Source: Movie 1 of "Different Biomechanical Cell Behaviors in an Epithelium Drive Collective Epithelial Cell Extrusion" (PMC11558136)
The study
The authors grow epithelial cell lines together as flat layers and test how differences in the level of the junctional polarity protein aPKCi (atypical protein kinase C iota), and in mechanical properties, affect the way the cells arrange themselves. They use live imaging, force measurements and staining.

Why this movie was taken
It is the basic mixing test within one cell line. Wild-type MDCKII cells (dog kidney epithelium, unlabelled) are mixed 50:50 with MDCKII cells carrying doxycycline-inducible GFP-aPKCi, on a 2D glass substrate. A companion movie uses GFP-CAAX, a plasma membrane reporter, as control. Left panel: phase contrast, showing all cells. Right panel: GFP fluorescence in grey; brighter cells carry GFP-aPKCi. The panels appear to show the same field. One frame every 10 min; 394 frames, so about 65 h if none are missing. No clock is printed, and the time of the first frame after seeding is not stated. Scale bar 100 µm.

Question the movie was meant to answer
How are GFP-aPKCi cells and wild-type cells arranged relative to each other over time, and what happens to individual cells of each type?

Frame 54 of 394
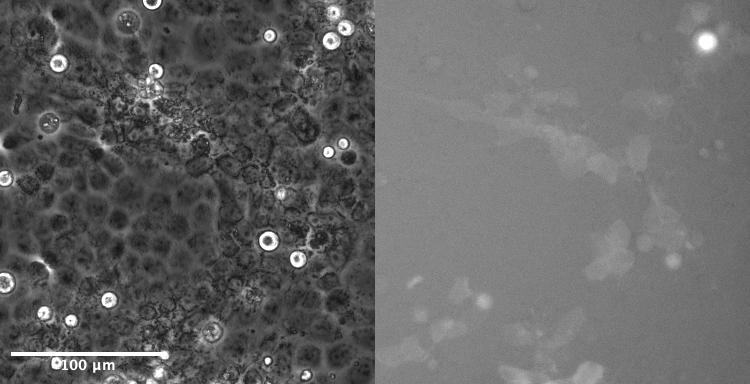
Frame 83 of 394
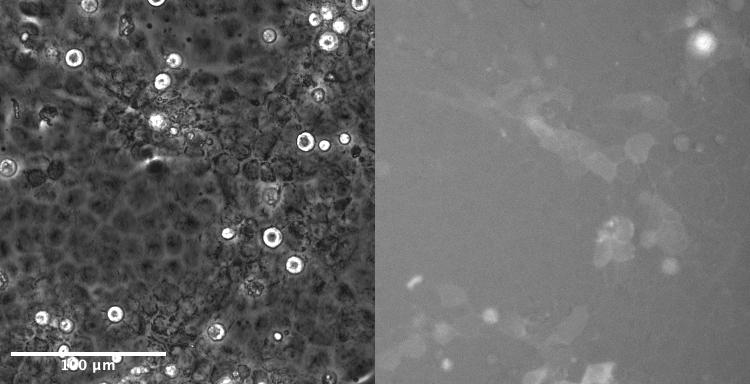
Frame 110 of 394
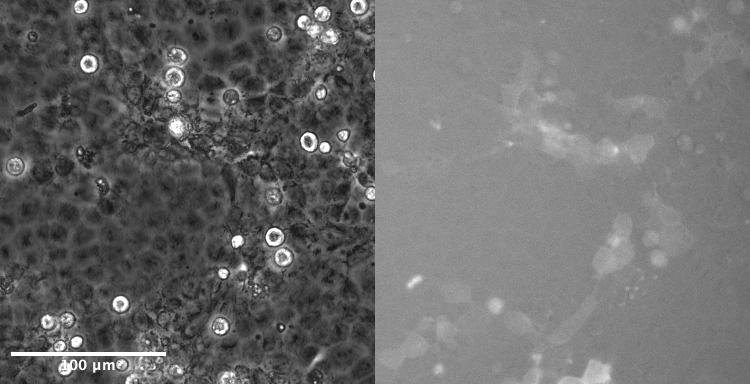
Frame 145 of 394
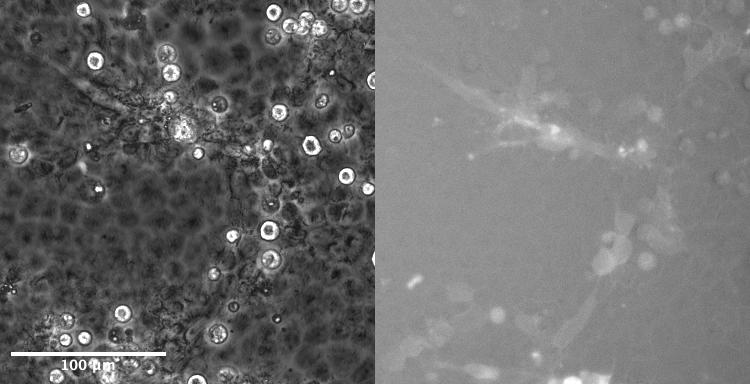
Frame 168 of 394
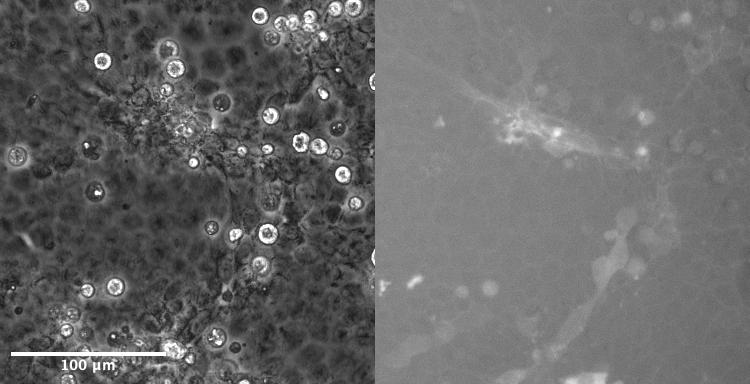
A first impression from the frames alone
Scattered GFP-aPKCi cells condense into one broken arc around the rim of a wild-type patch. Seen: carriers begin as broad patches and short chains. From about frame 100 they narrow into an upper heap and a lower cord. A faint GFP band curves between the two, and together with the lower outliers they trace the border of the unlabelled cobblestone patch to the end. Inference: the condensed carriers may be sorting into a boundary between compact wild-type areas rather than into a round island, as minimising carrier/wild-type contact alone would predict. A stretched rim shape suggests the surrounding tissue sets the geometry. The cell types differ mainly in GFP-aPKCi, so this would be sorting within one cell line.

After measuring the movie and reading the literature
Labelled cells thin into strands where they began
In the one field filmed, kidney cells making extra aPKCi were already arranged in a broken curved band at the first frame, and over 65 hours they narrowed there into a heap and a thin cord between smooth unlabelled areas, rather than gathering from scattered positions onto the rim of one patch.

The movie follows MDCKII cells carrying inducible GFP-aPKCi mixed with wild-type cells. The first reader saw scattered carriers condense into an arc around one wild-type patch. Part of this holds, in one field.

The test that matters most came out against a strong reading. Carriers avoid smooth unlabelled areas at 10 of 10 time points (0-4% against 31-33% by chance). But GFP-CAAX control cells avoid them too, more weakly (11-16% against 29-30%, 12 of 12 settings). Exclusion is therefore not in itself a sign of aPKCi-driven sorting. The control lasts only 10 h, so the later strand stage has no control at all.

What is seen is narrowing. Both main groups become thinner: the lower from elongation 1.5 to 2.8-4.8, the upper from 1.45 to 3.1-4.5. The change is irregular, and local strand width does not fall. The two largest objects come to hold about three quarters of labelled area. By eye, the cord forms when a small group stretches and meets a spindle cell near frame 170, while a group to its right dwindles.

The carriers do not assemble from scattered positions. The band is visible at frame 1, and 73% of labelled pixels at frame 3 lie within 8 um of the late pattern, against 37% by chance. Overlap then rises, and tissue drifts inward by about 4 pixels over the first 120 frames before reversing. Imposed motion of similar size is recovered, so large recruitment is unlikely.

Carriers do not trace one patch's rim. The narrow-rim tests show no excess (0 of 9; 0 of 7), while a synthetic rim is detected 7 of 7. A wide band is borderline at one time point.

The source paper already reports segregation and single-cell extrusion. Its Fig 1A outlines this same field to 72 h, including the curved band, and Fig 1C shows strands in another sample. Supplementary figures show no other such mix.

The cause is untested. Early segregation followed by crowding in seams is my best guess, but the patch shows no consistent expansion, and clonal geometry alone remains a serious rival. In Movie 4 the roles are reversed: aPKCi islands enlarge and MCF-10A cells are squeezed into strands. This suggests that lying between growing domains can make strands, whichever cell is there. Wild-type compaction of polarity-deficient MDCK cells is known.

Several fields, a 65 h CAAX control and a wild-type marker would decide it.

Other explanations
1. Clonal or seeding geometry plus crowding, with no aPKCi-specific sorting. For: band present at start; CAAX cells also avoid smooth areas (12 of 12) and form short chains; matched first 10 h shows no clear shape difference (area-weighted elongation aPKCi 2.8 to 2.1, CAAX 2.1 to 2.3). Against: avoidance is stronger in the aPKCi field (0-4% vs 11-16%), and the paper's homotypic index is higher (about 0.55-0.63 vs 0.31-0.32), but from two experiments against one. About 0.3.
2. Active recruitment onto one patch's rim (first reader). For: visual impression; overlap rises from 73% to 95%; small early inward flow and carrier convergence; 60-px hint at frame 350. Against: band at frame 1; no rim excess at 25-40 px with a passing positive control. About 0.1.
3. Loss of carriers alone leaves strands. For: rounded compact GFP+ objects 1-2 at frames 1-20 and 10 at frame 394 (irregular between); the right group dwindles (by eye); the paper reports extrusion. Against: GFP+ area does not fall (12,300 px at frame 3, 18,200 at 390), confounded by display scaling. About 0.1 as sole cause.
4. Threshold or display artefact. Against: narrowing holds with half-maximum, fixed and rod-scaled masks, though not monotonic. About 0.05.

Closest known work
PMC11558136 (source; opened): same field. Segregation, single-cell extrusion and an outline of the curved band to 72 h are already there. New here: measured narrowing, early overlap, no single-patch rim excess, and the last roughly 40 h.
PMC4848481 (opened, passages read), nearest outside paper: wild-type MDCK compact and eliminate scribble-knockdown MDCK cells, with cells elongated at the interface. Same: MDCK, polarity-gene difference, mechanical crowding. Differs: gene and direction; no seam-like strands in the passages read. Compaction of carriers was not measured here.
PMC5282066 (abstract only): interface actomyosin between differently fated fly cells drives elimination and cysts.
PMC2903597 (abstract only): Lgl/Mahjong cell competition.
Six searches returned no paper on aPKC-high strands between wild-type domains; this is a limited search.

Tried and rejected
- Rim of one patch at 25, 40, 60 px: no excess except 1 borderline point.
- Domain exclusion as an aPKCi-specific sign: rejected after the CAAX control also gave it.
- Strong recruitment by flow: not seen, with sensitivity shown by imposed motion; a small early inward drift remains.
- GFP brightening as accumulation: rod debris changes too.
- Shape difference from CAAX in the shared 10 h: none clear.
- Perimeter-squared/area and median skeleton width: no clear trend.
- Phase outlines in the GFP channel: r 0.20-0.36 to frame 350, 0.08 at 390; CAAX 0.07-0.15; cause unresolved.

